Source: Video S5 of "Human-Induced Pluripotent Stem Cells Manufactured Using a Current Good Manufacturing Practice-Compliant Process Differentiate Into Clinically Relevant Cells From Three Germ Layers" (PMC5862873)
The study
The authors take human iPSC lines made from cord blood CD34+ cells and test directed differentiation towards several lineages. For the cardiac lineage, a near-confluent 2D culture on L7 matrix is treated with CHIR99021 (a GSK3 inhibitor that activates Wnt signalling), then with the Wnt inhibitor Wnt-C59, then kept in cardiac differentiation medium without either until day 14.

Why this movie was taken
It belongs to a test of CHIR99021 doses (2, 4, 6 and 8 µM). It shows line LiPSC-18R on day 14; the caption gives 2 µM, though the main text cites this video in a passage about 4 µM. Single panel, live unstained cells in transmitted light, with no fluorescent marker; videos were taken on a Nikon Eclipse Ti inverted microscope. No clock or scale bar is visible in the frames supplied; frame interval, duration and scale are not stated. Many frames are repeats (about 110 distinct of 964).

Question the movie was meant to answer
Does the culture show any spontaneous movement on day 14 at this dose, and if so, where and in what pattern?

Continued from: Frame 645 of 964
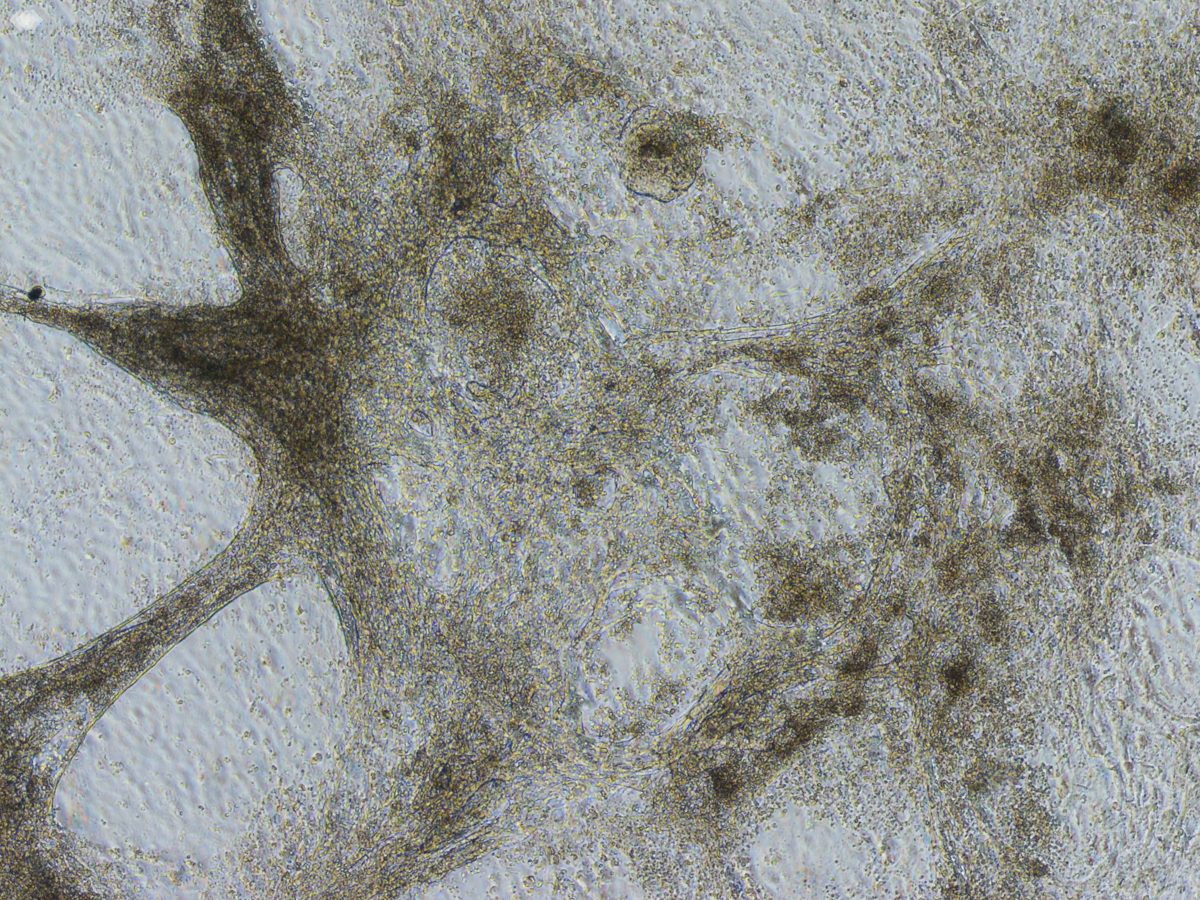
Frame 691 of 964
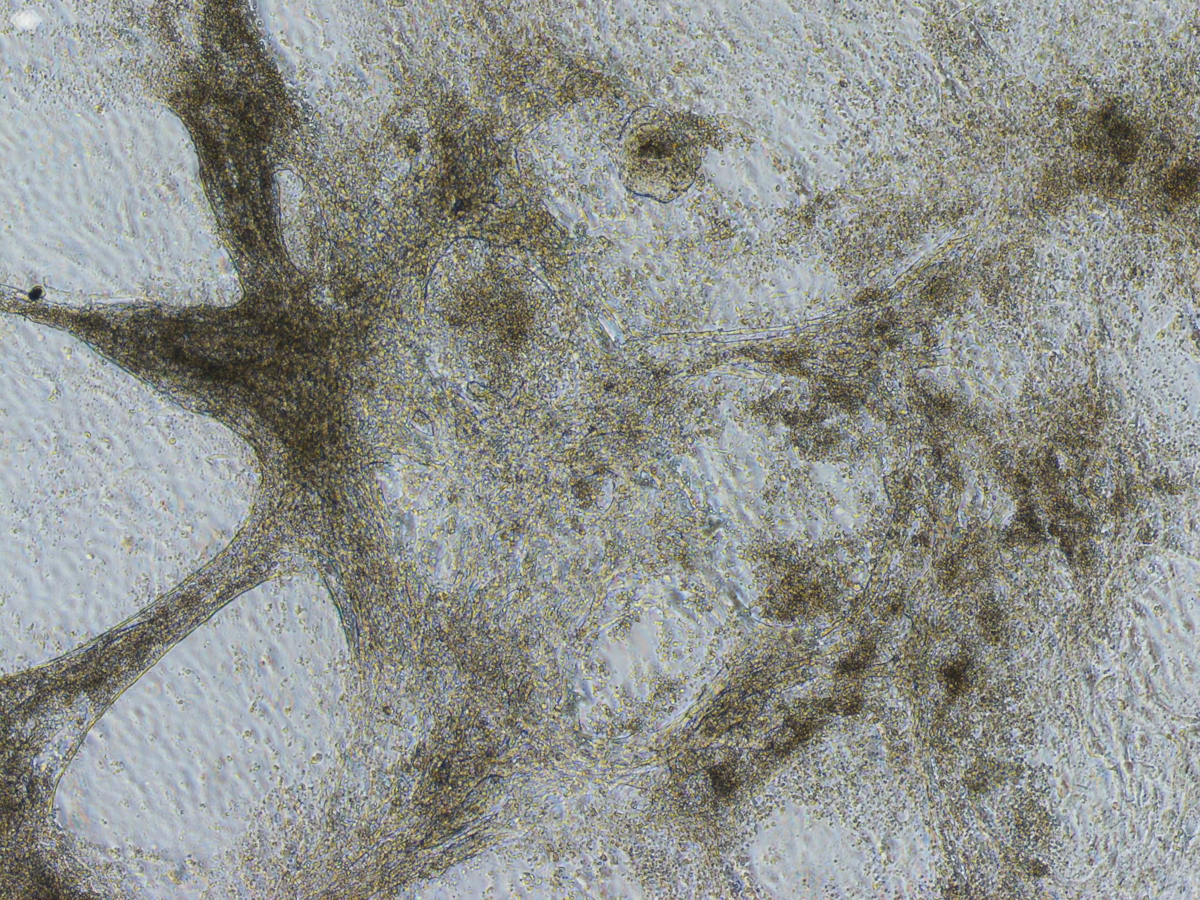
The tissue relaxes from the large outward pull. The dense patch between the arched gap and the pale gap returns most of the way toward the flank, then fully, and the gap's rims close in to their resting spacing. The trunk's junction slides back from its spike over the same steps, so the cord has a pulse that matches the sheet's.

Pull and release at one place, repeated, are what calcium-driven shortening and its reversal would give: calcium is pumped back into stores or leaves the cells, cross-bridges detach, and stretched tissue springs back. Crawling cells would not be expected to return so exactly. Because cord and sheet let go together, the relaxation is a property of the network and not of a single patch, although the movement fades out toward the distant clumps.

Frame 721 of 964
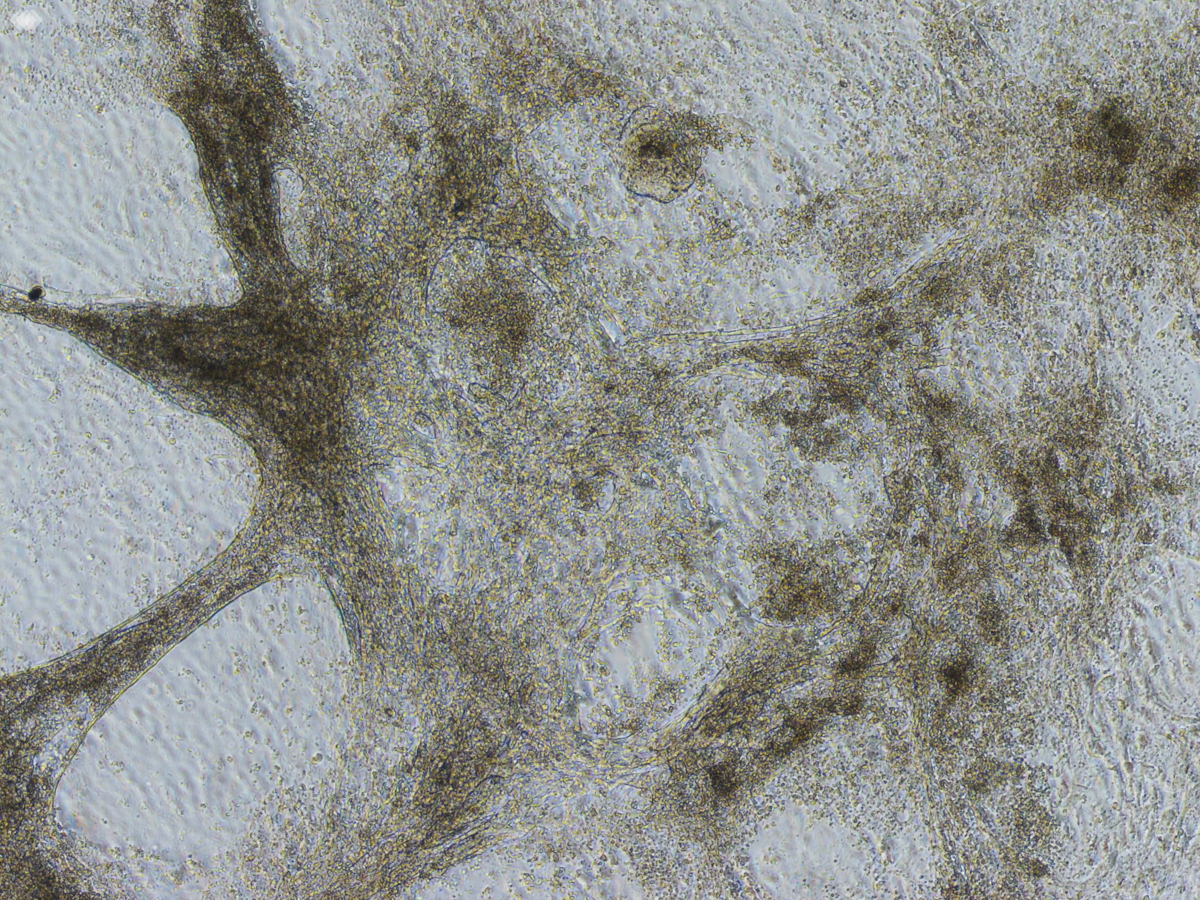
The sheet makes its strongest inward stroke so far. The flank, its arched margin and the narrow oval opening are drawn into the sheet together, the small clump and the dome-like patch follow partway, and the sheet between the flank and the dense patch shortens by about 1.5%. The scattered clumps beyond the pale gap remain still.

The inward stroke has now followed each observed relaxation, so sheet and surroundings appear to work in a fixed sequence. One possibility is a wave of excitation that reaches the sheet and the cord-side tissue at different times; another is two nearby pacemaking groups that keep step through gap junctions or by stretching each other. A third is a single contraction whose phases are reordered by sparse capture. Voltage or calcium imaging would be needed to decide, as this movement shows only where strain appears.

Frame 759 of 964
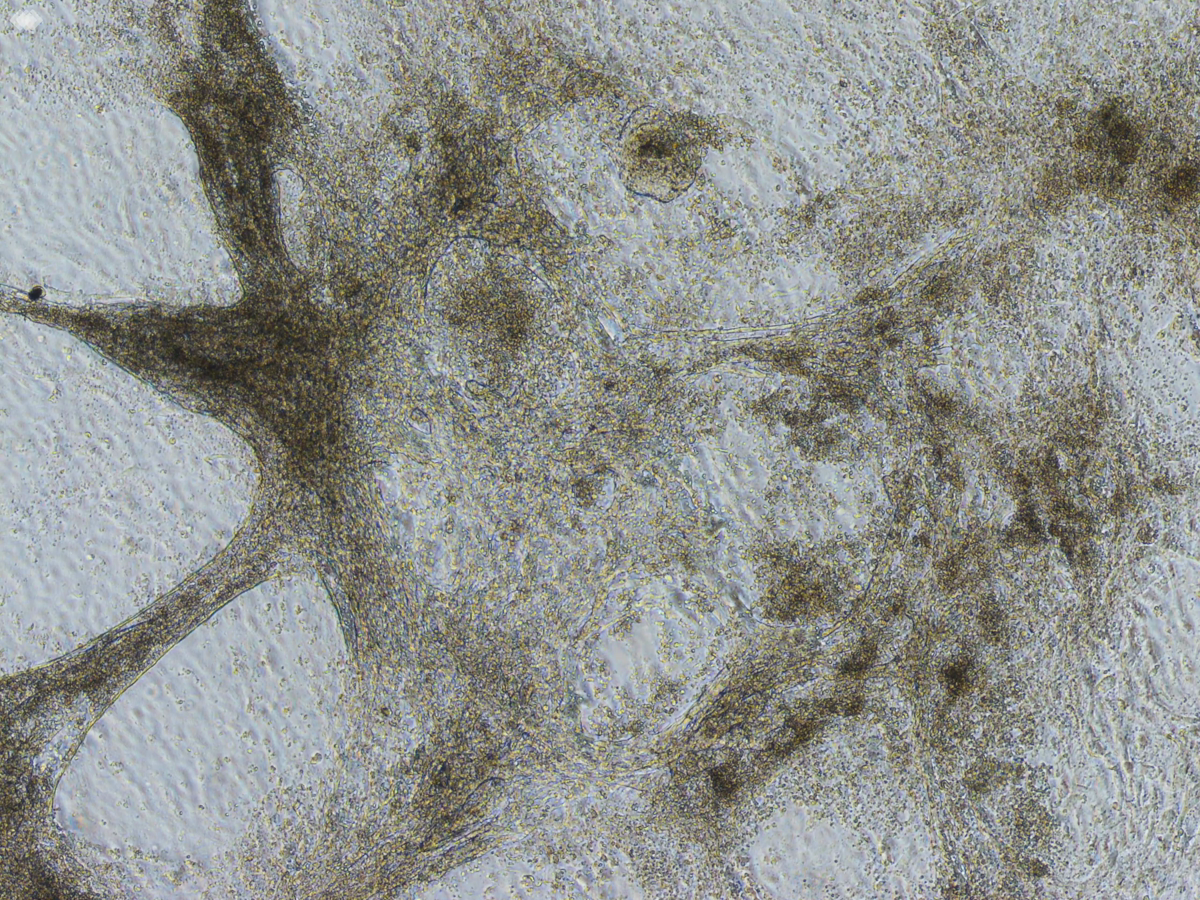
The flank recoils rapidly from its inward stroke and the next outward pull begins. Midway, cells in the strip between the flank and the narrow oval opening smear into streaks while the scattered clumps and bare matrix stay sharp, so this tissue is moving during the exposure. By the end the strip is crisp, flank and oval opening lie nearer the trunk than at rest, and the dense patch between the arched gap and the pale gap has moved well away from them.

The same smear appeared during an earlier recoil, at the same flank and stage of the cycle, which image processing would not reproduce. The flank's overshoot toward the trunk fits active shortening on the trunk side as the sheet lets go. The trunk's junction also starts to shift toward its spike, so the cord takes part. Rhythmic force is now clear, while cell identity still rests on inference.

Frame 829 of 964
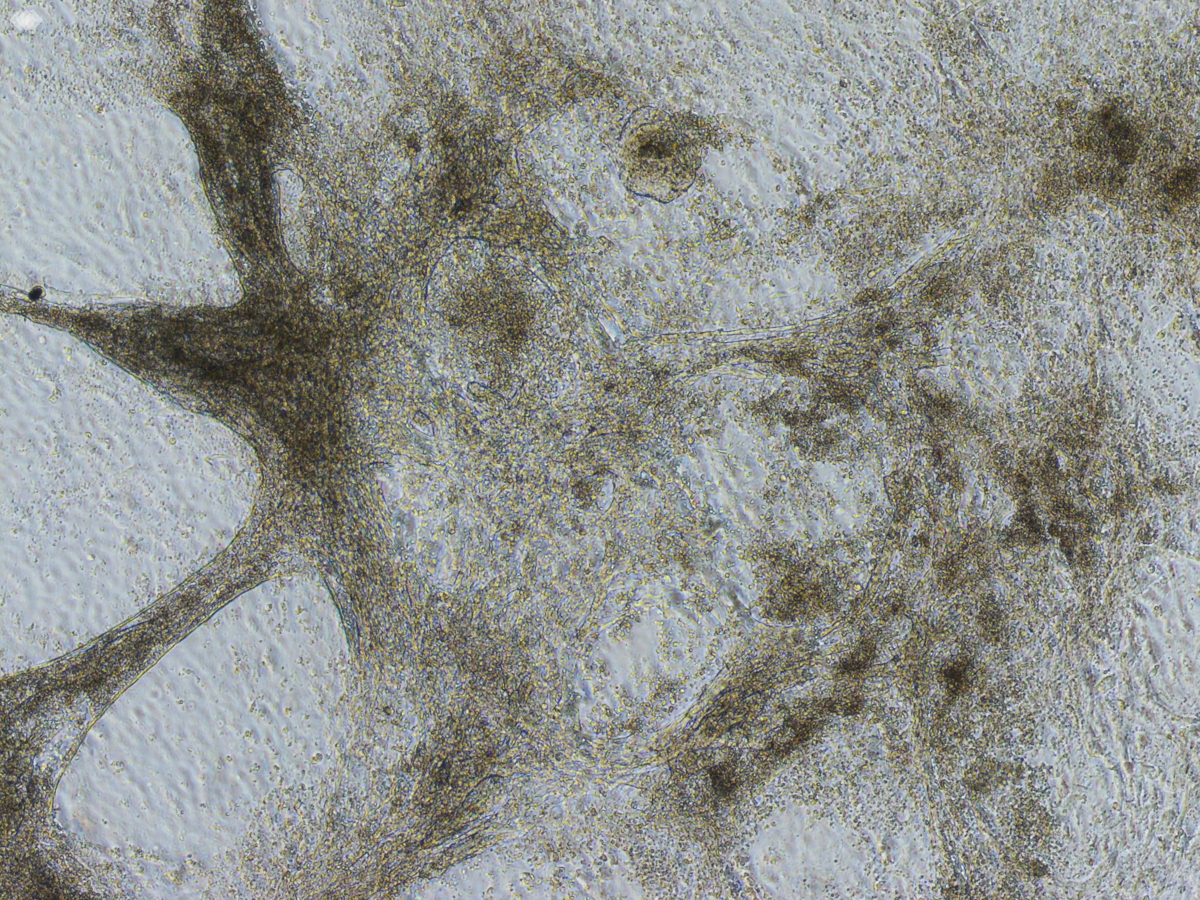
The outward pull peaks and then relaxes. The dense patch between the arched gap and the pale gap moves its full distance from the flank, together with the far side of the pale gap and the trunk's junction; it returns halfway and then to rest. At the end the flank has perhaps just begun to move inward again.

The rise, half-way release and rest match the earlier outward pulls step for step, so the beat keeps its form. Such constancy fits a stable pacemaker and well-coupled cells. The spike's small shortening at the peak again places the cord inside the beating network, although a cord can also shorten because cells at its base pull on it. The distant clumps still hardly move, so force either is not generated there or does not reach them through the adherent tissue between.

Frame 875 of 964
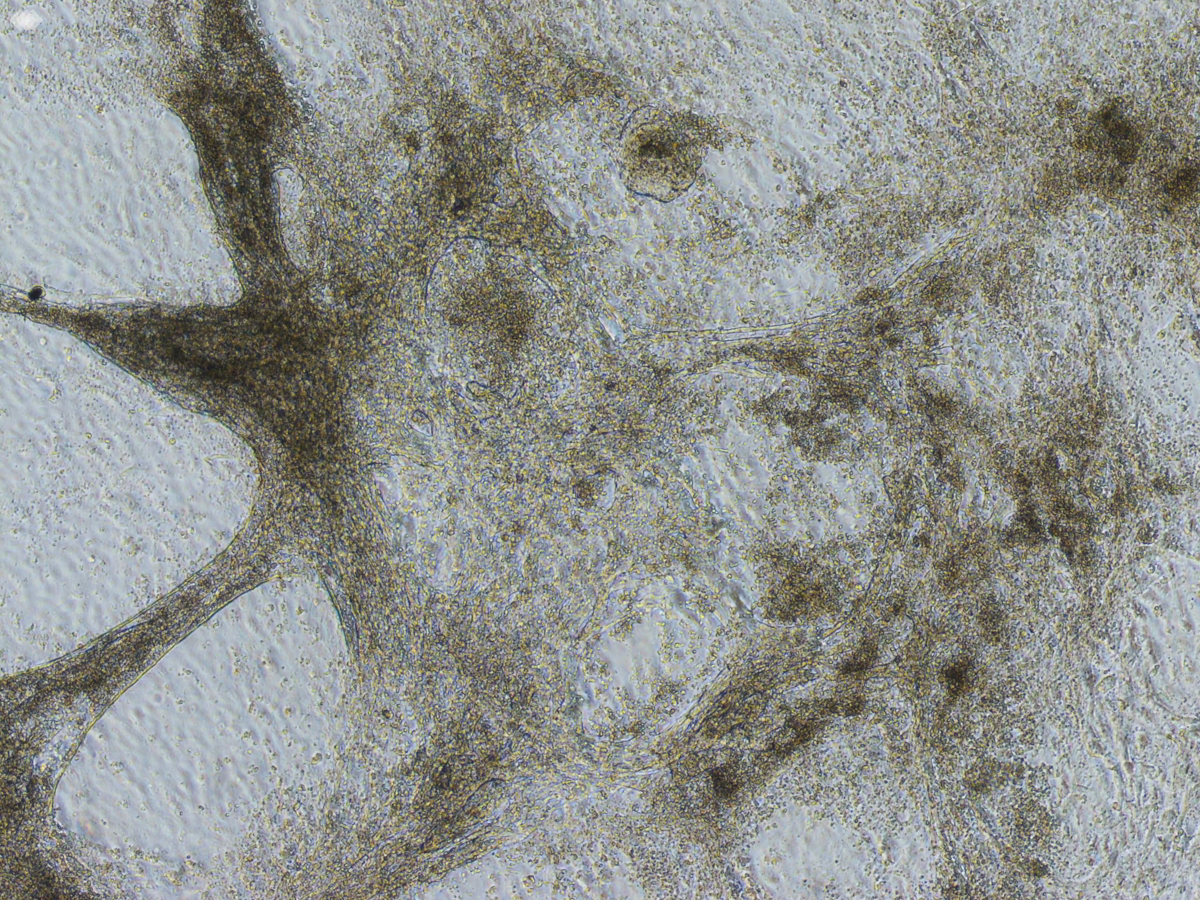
The tissue makes an inward stroke and then an outward pull. First the flank and the narrow oval opening are drawn into the sheet, which shortens. By the end the dense patch between the arched gap and the pale gap and the tissue on the gap's far side have moved outward, the gap is wider, the sheet is stretched and the trunk's junction has shifted toward its spike.

The wide gap with its crisp arc is thus the stretched state of the sheet, with shortening in the tissue around it; the sheet's own shortening is the other stroke. The two follow each other here without the intermediate stages seen before, probably because moments were lost in recording rather than because the beat speeded up. The thick cord moves with the outward pull, so excitation or at least force extends beyond the thin sheet. The spacing of moments gives a pattern but not a rate.

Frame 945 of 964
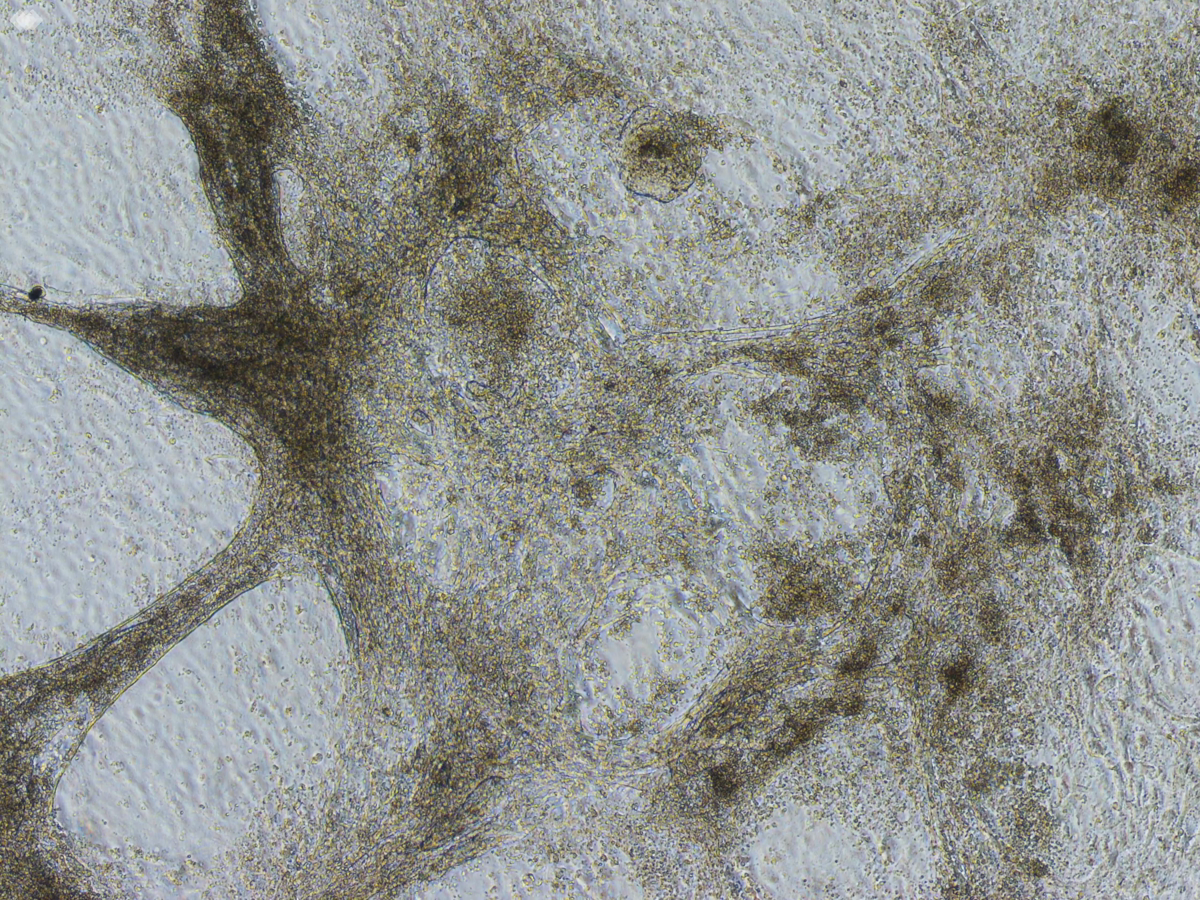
The tissue holds the outward position through most of this interval because one image is repeated, not because the muscle stays contracted. At the end a new moment shows it relaxing: the dense patch between the arched gap and the pale gap has gone more than half way back toward the flank, and the gap's cord-facing rim and far side move back as well. The rest of the return is not seen.

This half-way state matches those in earlier relaxations, as expected of elastic recoil while calcium falls and cross-bridges let go.

Near the movie's end, the best reading is a regular, small-amplitude beat: the sheet shortens, recoils, is stretched by its surroundings and relaxes, with the thick trunk moving less but in step. Distant clumps take little part. Rhythm and full reversal make cardiomyocytes very likely, although without a marker their share of the tissue remains unknown.

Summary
By day 14, the cells have formed thick, taut cords joined to a thinner, patchy sheet, with cell-sparse gaps between them. The tissue beats: small, reversible movements, well under a cell's width, repeat at fixed places throughout. Two opposite strokes alternate. In the inward stroke (frames 3, 207, 345, 461, 575, 713 and 851) the trunk's flank is drawn into the sheet, which shortens by about 1 to 1.5%. In the outward stroke (139, 277, 415, 645, 783 and 875, with a partial one at 529) the dense patch between the arched gap and the pale gap moves away from the flank, the pale gap widens and the sheet is stretched by about 1%, while the trunk's junction shifts toward its spike, which shortens by under 1%. After each stroke the tissue returns to the same resting place, except that the last return is only partly seen.

Calcium-triggered sarcomere shortening in coupled cardiomyocytes, followed by elastic recoil, is the likely cause. The steady, inward-curving cord margins show constant tension on which these pulses are superimposed. No clock is visible, so only frame numbers can be given.

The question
Yes, the culture moves spontaneously. The movement is strongest in the sheet between the thick trunk and the pale gap and in the dense patch beyond the flank, smaller in the trunk and its spike, and slight or absent in bare matrix and the scattered clumps farther away. It is not drift, since neighbouring regions move in opposite directions, nor focus, since distant tissue stays sharp while the flank smears in mid-recoil (231 and 737).

The pattern looks regular: each stroke recurs roughly every 115 to 140 file frames. The file holds only about 38 distinct moments, with long repeats near the start and end, or five to six per cycle. A rate in beats per minute therefore cannot be given, a faster true rhythm could be disguised, and the order of the strokes is provisional. A day-14 video of the same line labelled 4 µM also shows repeated, reversible motion, so both cultures beat; different fields and magnifications prevent ranking the doses, and this movie's dose is itself uncertain (2 or 4 µM). Movement alone does not give the share of cardiomyocytes. In a later study of this line with 6 µM CHIR99021, beating areas grew from small patches to 500 µm or several millimetres, and about 68% of cells were troponin T positive on day 14 [PMC6982271].

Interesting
First, the sheet is shortened in one stroke and stretched in the other. Two contracting groups may fire in sequence, or the sheet may be passively stretched by its surroundings, as suggested for the centre of other hiPSC-cardiomyocyte sheets [PMC7511828]. The alternation is well supported, its cause a guess. Fast calcium or voltage imaging together with motion tracking would separate these and give the true order.

Second, the thick cord moves in step but much less than the thin sheet. It may contain contracting cells under a stiff load, or be mostly stroma pulled by others. Troponin T, vimentin and connexin 43 staining would show its make-up; nifedipine should stop calcium-driven pulses and largely spare steady stromal tension, while blebbistatin should reduce both.

Third, a compact rounded clump and a dome-like patch have smooth, sharply outlined borders. The dome is carried by the beating sheet and expands slightly in both strokes, as a soft, passive island might. They could be epithelial or other non-cardiac islands, or residual undifferentiated colonies; this is a guess from shape and motion. Staining for E-cadherin, SOX17 and OCT4 alongside troponin T would test it.

